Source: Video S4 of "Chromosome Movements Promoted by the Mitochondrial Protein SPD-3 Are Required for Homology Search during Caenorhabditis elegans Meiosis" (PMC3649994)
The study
The authors isolated the mutant spd-3(me85) in a genetic screen in the nematode C. elegans. It has an early stop codon predicted to remove the last 61 amino acids of SPD-3. They ask what SPD-3 does in early meiotic prophase, when chromosome ends are attached to the nuclear envelope and homologous chromosomes pair.

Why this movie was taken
It is the mutant movie in a set of live recordings of different genotypes; the wild-type counterpart is Video S3. It shows transition zone nuclei (early meiotic prophase) in the germ line of spd-3(me85) worms expressing SUN-1::GFP (single channel, shown in grey). SUN-1 is an inner nuclear envelope protein; at this stage it forms bright aggregates where chromosome ends are attached. The methods describe immobilised adult hermaphrodites and maximum projections of Z-stacks with 1 µm spacing. Sections through the whole depth of the nuclei were taken every 5 s, for about 6 min. One panel, no printed clock. Scale bar 15 µm.

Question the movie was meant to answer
How do SUN-1::GFP aggregates look and behave over time on the nuclear envelope of spd-3(me85) nuclei?

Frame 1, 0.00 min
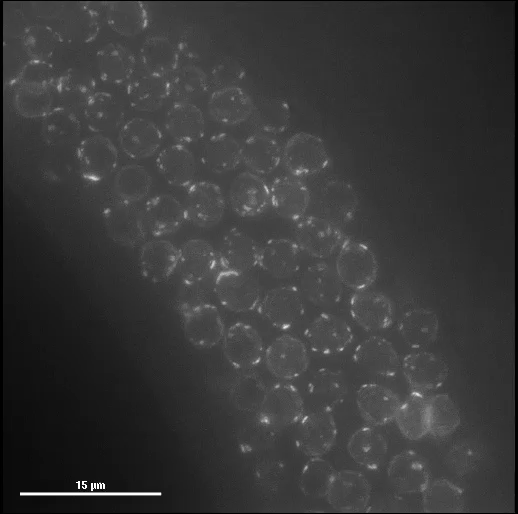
Germ cell nuclei here are in the transition zone, where each chromosome must find its homologue. SUN-1 spans the inner nuclear membrane and pairs with the KASH protein ZYG-12 in the outer one. In wild-type worms, this bridge links chromosome ends, mainly at their pairing centres, to cytoplasmic dynein and microtubules. SUN-1 gathers at the attachments; the aggregates travel along the envelope, meet, merge and separate, averaging about four per nucleus (PMC2991264). SPD-3 is a mitochondrial protein (PMC10488725), so its loss might act indirectly, perhaps through energy supply. The movie tests whether attachments still form and move when SPD-3 is truncated.

In these spd-3(me85) nuclei, SUN-1 does assemble into aggregates, so the mutation does not block this step. Most nuclei carry several small, separate foci spread around a faint SUN-1::GFP rim; foci inside the outline probably lie on the upper or lower envelope, flattened by projection. Larger patches are rarer, although one central nucleus has an extended cap on one side and one at the outer flank has a bright patch at its lower pole. One nucleus in the upper germ line shows an almost smooth rim and may be at a different stage. An adjoining pair is brighter overall yet still carries bright rim aggregates. The scatter could reflect poor coalescence, but a single frame cannot show whether the ends are moving.

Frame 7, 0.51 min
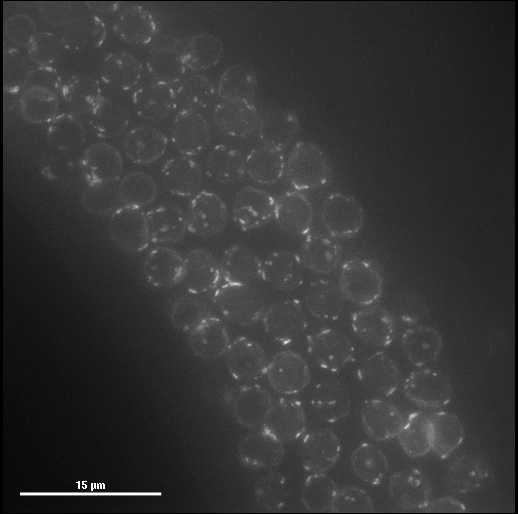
Over these 30 seconds the chromosome-end attachments persist but move little relative to their own nuclei. The whole germ line slides by about 1 µm at its upper end and nearly 2 µm at its lower end, carrying neighbouring nuclei together, so most of the apparent travel is tissue movement, not chromosome movement. Within nuclei, the central cap stays on the same side, a bright focus at the pole of the nucleus just below it holds its place, and a lone focus on the face of another nucleus stays near the middle. Other foci shift slightly or change shape: in one nucleus of the bright adjoining pair, two rim aggregates draw together until they nearly touch, but no nucleus gathers its scattered foci into one large patch. A change in focal depth accompanies the slide, so foci that appear or vanish are not safe evidence of assembly or merging.

In wild type, most aggregates move at 40–160 nm/s and repeatedly meet and part (PMC2991264). Weak force from dynein, or poor transmission of it, could explain the restraint here.

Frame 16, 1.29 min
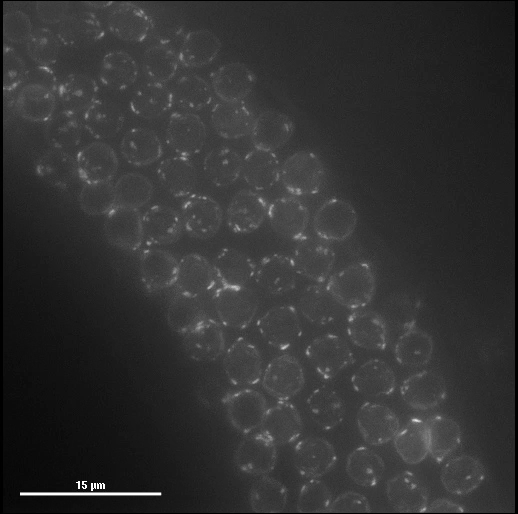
Chromosome ends in spd-3(me85) nuclei can still be pulled, at least occasionally. In one nucleus on the outer flank, a SUN-1 aggregate leaves the focus beside it and runs about 2 µm along the envelope in roughly 15 s (0.69–0.94 min). As it arrives, that side of the nucleus is drawn out to a point beneath it, and the tapered shape, with SUN-1 at its tip, remains. The other foci of this nucleus stay on their own sides, so rolling does not explain the run. A speed near 140 nm/s lies within the wild-type range, and in wild type moving aggregates also pull the envelope outward (PMC2991264). Microtubule-based pulling through SUN-1/ZYG-12 is therefore the likeliest cause, though the movie shows no motor.

Such runs are uncommon over these 47 seconds. The germ line drifts by under 1 µm. Relative to their nuclei, the bright focus at the pole below the central cap and the lone mid-face focus in a nucleus at the germ-line edge both hold position. Foci in two nuclei further along regroup on the face and near one pole, although changing depth leaves merging uncertain. Most nuclei keep a scattered pattern. The central "cap" repeatedly resolves into branches where nuclei meet, so it probably includes aggregates from neighbouring envelopes as well. Force may be weakened or infrequent rather than absent.

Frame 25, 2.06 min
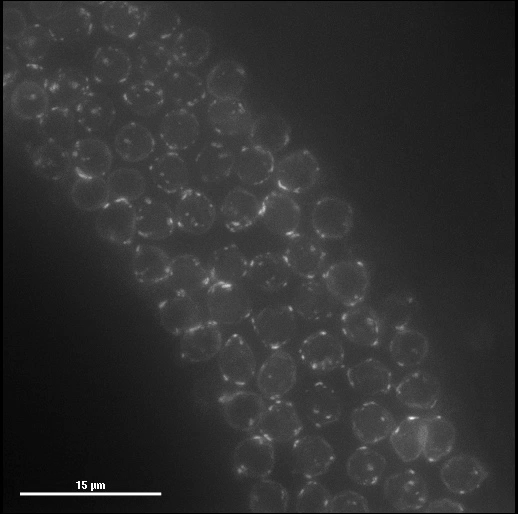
Local clustering now occurs in spd-3(me85) nuclei, but it stays confined to small parts of the envelope. Where two neighbouring nuclei meet, above and to one side of the central cap, separate SUN-1 foci draw into a nearly continuous bright streak over about 25 s, and it is still there, somewhat uneven, at the end. The streak may combine aggregates from both envelopes. A clearer case lies on the other flank: along the rim of one nucleus, a single focus is joined by a second and the two lengthen into a bright crescent over about 15–20 s. The neighbours it faces have almost smooth rims, so these aggregates probably belong to one envelope. Chromosome ends can therefore still be brought close together over short distances, although a change of depth may help reveal the second focus.

Most other nuclei keep several dispersed foci. The central cluster stays in place, and the pole focus below it stays put, while the tissue drifts under about 1 µm. Two nuclei below the cap become more oval, one tapering toward a pole with SUN-1 foci. Cytoskeletal pull through SUN-1/ZYG-12 could do this, as could crowding or tissue strain. Together, this fits mainly short-range movement, though not its cause.

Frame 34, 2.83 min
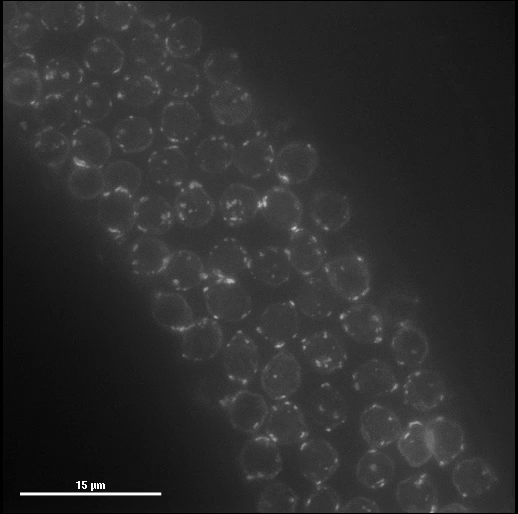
Chromosome-end attachments in spd-3(me85) nuclei keep regrouping locally, and most nuclei do not collect them into one dominant patch. The junctional SUN-1 streak above the central cap breaks up and shortens over about 30 s into a compact cluster. The earlier streak was therefore a passing arrangement of separate aggregates, not a stable fusion. In the nucleus beside it, foci lining the lower rim give way to a tight group over the face. Its attachments may have moved along the envelope, but the nucleus could also have rolled, or its focal depth changed. The next nucleus gathers foci at one pole, where its outline bulges slightly, yet keeps others over its face. A local cytoskeletal pull could explain this, though projection overlap remains possible.

Other groupings simply persist: the central branched cluster, the pole focus below it, and, on the outer flank, a bright patch at the lower pole of one nucleus and the crescent on the rim of another. Clustering is thus possible here, but its turnover differs between nuclei. The two ends of the visible germ line shift apart by roughly 1 µm each, which adds tissue strain to the apparent motion. Some force probably still reaches the chromosome ends, but its effects remain local.

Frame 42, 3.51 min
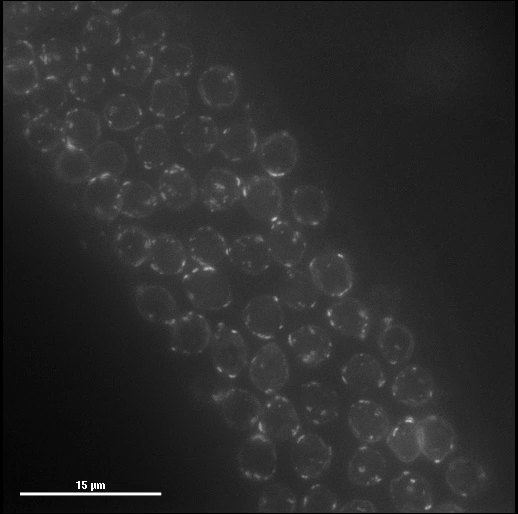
Several groups of chromosome-end attachments in these spd-3(me85) nuclei now spread apart. The compact cluster above the central cap opens within about 15 s into short, separate SUN-1 bars on the facing rims of two neighbouring nuclei, and they stay apart. It was therefore probably aggregates from two envelopes lying close together, not one patch formed by merging. The central branched cluster likewise thins, leaving elongated foci mostly along the upper rim of the nucleus beneath it. At the germ-line edge, a bright focus at one nucleus's pole gives way to a crescent along that rim. Its attachments may have spread along the membrane, although a small roll of the nucleus could look the same.

Spreading is not general. Elsewhere, nuclei keep several dispersed foci, the lone mid-face focus near the edge holds its place, and the bright patch on one outer-flank nucleus stays compact at the same pole. The upper germ line slides about 2.5 µm but the lower end only about 1 µm, so tissue shear helps separate neighbours. Attachments clearly persist, but long travel around the envelope is not evident in this interval.

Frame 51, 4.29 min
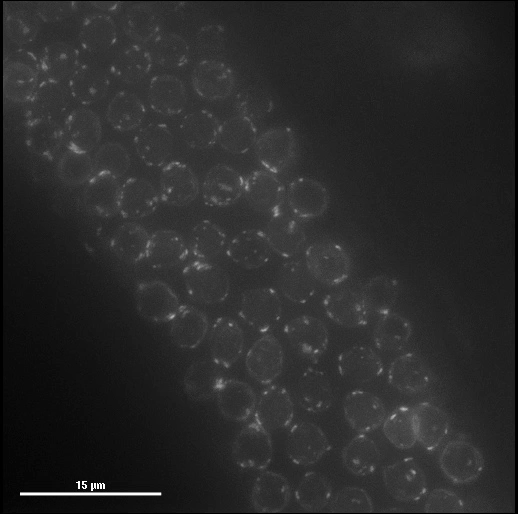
Local gathering resumes in spd-3(me85) nuclei, so the spreading I noted last time was a passing phase. In one nucleus in the middle of the germ line, a SUN-1 cluster already present on its lower side loosens for about 10–15 s and then draws together again into a compact patch. The patch lasts to the end, while other foci stay on the rim. In another nucleus, foci near the upper pole draw into short bars. Chromosome ends therefore probably still converge over a micron or so, though rolling or focal shift could contribute. The cluster on the central cap's rim also thickens again.

A nearby nucleus gives a stronger hint of force: the SUN-1 crescent along its lower rim shortens to a focus as that pole becomes pointed, and the shape persists. Microtubule-based pulling through SUN-1/ZYG-12 could do this, but so could strain from the tissue, which drifts roughly 1–1.5 µm in its middle and lower parts but under 0.5 µm at the upper left flank. Most nuclei keep dispersed foci, suggesting limited motion rather than complete immobility.

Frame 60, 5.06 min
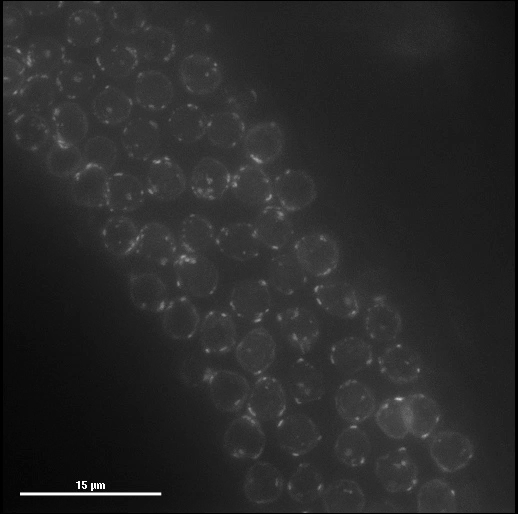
The local gatherings of the last interval prove reversible, so chromosome-end attachments in spd-3(me85) nuclei move back and forth over short distances. In the mid-germ-line nucleus, the compact SUN-1 patch opens within about 15 s into an arc of short bars along its lower side, then into smaller foci. Such reversal is not itself a defect: in wild type, most aggregates stay together for less than a minute before splitting or fusing again (PMC2991264).

The flank nucleus that was drawn out earlier now shows a brief second pull. At about 4.46 min a SUN-1 aggregate on the same side slides toward the mid-flank and becomes a bar, and the envelope juts out beneath it; within about 15 s the bar is a focus again and the nucleus rounds. Its other foci stay put, so intermittent microtubule pulling through SUN-1/ZYG-12, followed by release, fits better than rolling. The nucleus with the pointed pole also rounds up, over roughly 30 s, with its pole focus flanked by foci along the lower rim; relaxing tissue strain could explain that one.

Farther up the germ line, a bar on one nucleus's face separates into several foci. The cluster by the central cap keeps its place as a group of distinct bars. The tissue drifts about 1.5 µm, fairly uniformly, so shear explains less here.

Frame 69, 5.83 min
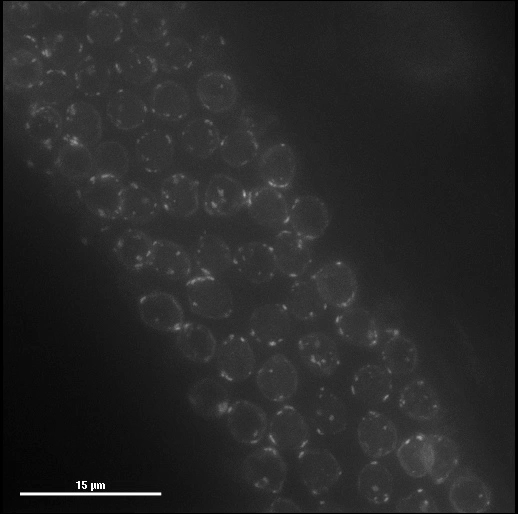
Chromosome-end attachments in spd-3(me85) nuclei stay anchored while the germ line itself moves most: the tissue slides about 2 µm at its upper left flank but 4–4.7 µm at its lower end, mainly after 5.3 min and by more than 2 µm there in a single 5 s step. This stretch, probably from gonad or body-wall movement, carries whole nuclei and says nothing about chromosome motility.

Within nuclei, SUN-1 foci still rearrange locally. The cluster at the central cap resolves into an arc of bars along the upper rim of the nucleus beneath it and stays that way. At least part of it therefore probably belongs to that envelope, with neighbours having overlapped it earlier. A nearby nucleus gathers foci into a crescent at its lower side, which persists as a bar, while the next nucleus forms a similar bar that splits again.

The lone mid-face focus near the germ-line edge remains roughly central, the bright patch on one outer-flank nucleus keeps its pole, and most nuclei still carry several dispersed foci. Overall, truncated SPD-3 permits attachment and mostly short-range movement; the movie cannot distinguish weak force from impaired transmission.

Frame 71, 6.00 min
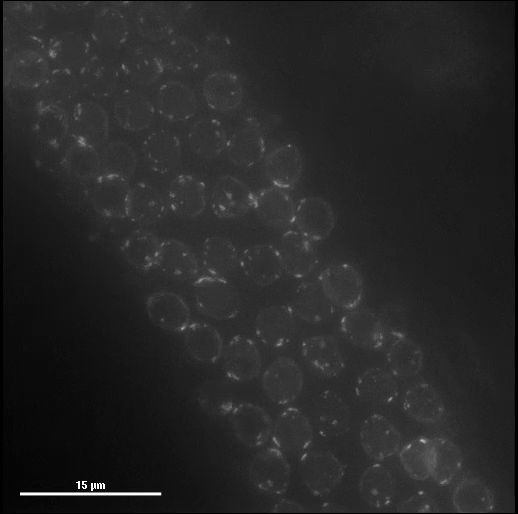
Chromosome-end attachments in spd-3(me85) nuclei largely hold their arrangement over these last 10 s. The arc of SUN-1 bars stays on the upper rim of its nucleus near the middle of the germ line, and the lone mid-face focus at the germ-line edge remains central, while the tissue carries both along by roughly 0.4–0.8 µm.

Small changes continue: in a nucleus just below the arc's neighbours, foci form a short, uneven row on the lower face, and in another just above, foci become clearer along the rim. Some nuclei dim at the same time, so a focal shift could explain part of this.

Most nuclei end as they began, with several dispersed aggregates, more than the average of about four reported per wild-type nucleus (PMC2991264). The mutant therefore retains attachment and some motion, but most of its chromosome ends remain separate and range over little of the envelope. Because wild-type patches are themselves short-lived, the contrast lies in number, size and travel rather than in whether clusters last. Reduced force is a plausible cause, though this movie does not measure dynein activity or energy supply.

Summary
SUN-1 and ZYG-12 are known to bridge the nuclear envelope, linking chromosome ends to dynein and microtubules so that homologues can meet. In spd-3(me85), SUN-1 aggregates are present from 0.00 min, mostly as several small foci per nucleus, and they persist to 6.00 min. Many hold their position within their own nucleus. Others regroup locally: a streak forms where nuclei meet by 2.06 min, compacts by 2.83 min and separates onto facing rims by 3.51 min; a cluster in one mid-germ-line nucleus tightens around 4.29 min and opens again by 5.06 min. One flank nucleus shows clear directed movement: an aggregate runs about 2 µm along its envelope between 0.69 and 0.94 min, and the nucleus is drawn out beneath it; a briefer pull recurs on the same side near 4.46 min. Whole-tissue sliding, greatest between 5.3 and 5.83 min, accounts for much of the apparent travel. A few nuclei do keep large groups, including a bright patch at one pole of an outer-flank nucleus for nearly the whole movie and a crescent on another from about 2 min. So attachment and some force survive, while most chromosome ends stay dispersed and move little.

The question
In spd-3(me85), SUN-1::GFP aggregates are mostly small, numerous and dispersed, about six or seven detected per nucleus against about four in the wild-type Video S3. They persist, shift over short distances and sometimes cluster. Their motion is reduced but not abolished: after removing local tissue drift, the median frame-to-frame speed is about 29 nm/s, against 41 in Video S3 and 16 in both sun-1(jf18) and dynein-depleted (dhc-1 RNAi) worms, and 7% of steps exceed 100 nm/s, against 17% in wild type and 3% in those two. These are projected, automated estimates from one animal each, and the strong drift here may inflate the mutant value. Reversible clustering is not the defect, since most wild-type contacts also last under a minute (PMC2991264). The severe loss of aggregate mobility published for spd-3 mutants agrees in direction (PMC10488725). The movie does not show why SPD-3 loss has this effect, whether through ATP, dynein or another route, or whether homologues pair.

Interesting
1. One nucleus in the upper germ line keeps an almost smooth SUN-1 rim for the whole movie, beside nuclei rich in foci. It may be at another meiotic stage, or have its aggregates out of focus. The contrast is fairly certain, its cause is not. Staining for SUN-1 phosphorylation and pairing-centre proteins would test this.

2. Two adjoining nuclei near the germ-line edge stay paired for 6 min, with raised diffuse SUN-1, a bright lens-shaped band where they meet, and rim aggregates on their outer sides. They are probably overlapping nuclei, but could be incompletely separated or abnormal cells. The association is clear, its meaning uncertain. Single optical sections with membrane, DNA and apoptosis markers would separate these.

3. The flank nucleus that is pulled out twice on the same side suggests that full-strength pulls still occur without SPD-3's C terminus, only rarely: its first run, near 140 nm/s, falls in the wild-type range. SUN-1 at the tip, with other foci staying put, makes pulling likelier than rolling or strain. If the defect is in how often motors engage rather than how hard they pull, drift-corrected 3D tracking should show fewer runs at normal speed; dynein depletion should remove them.

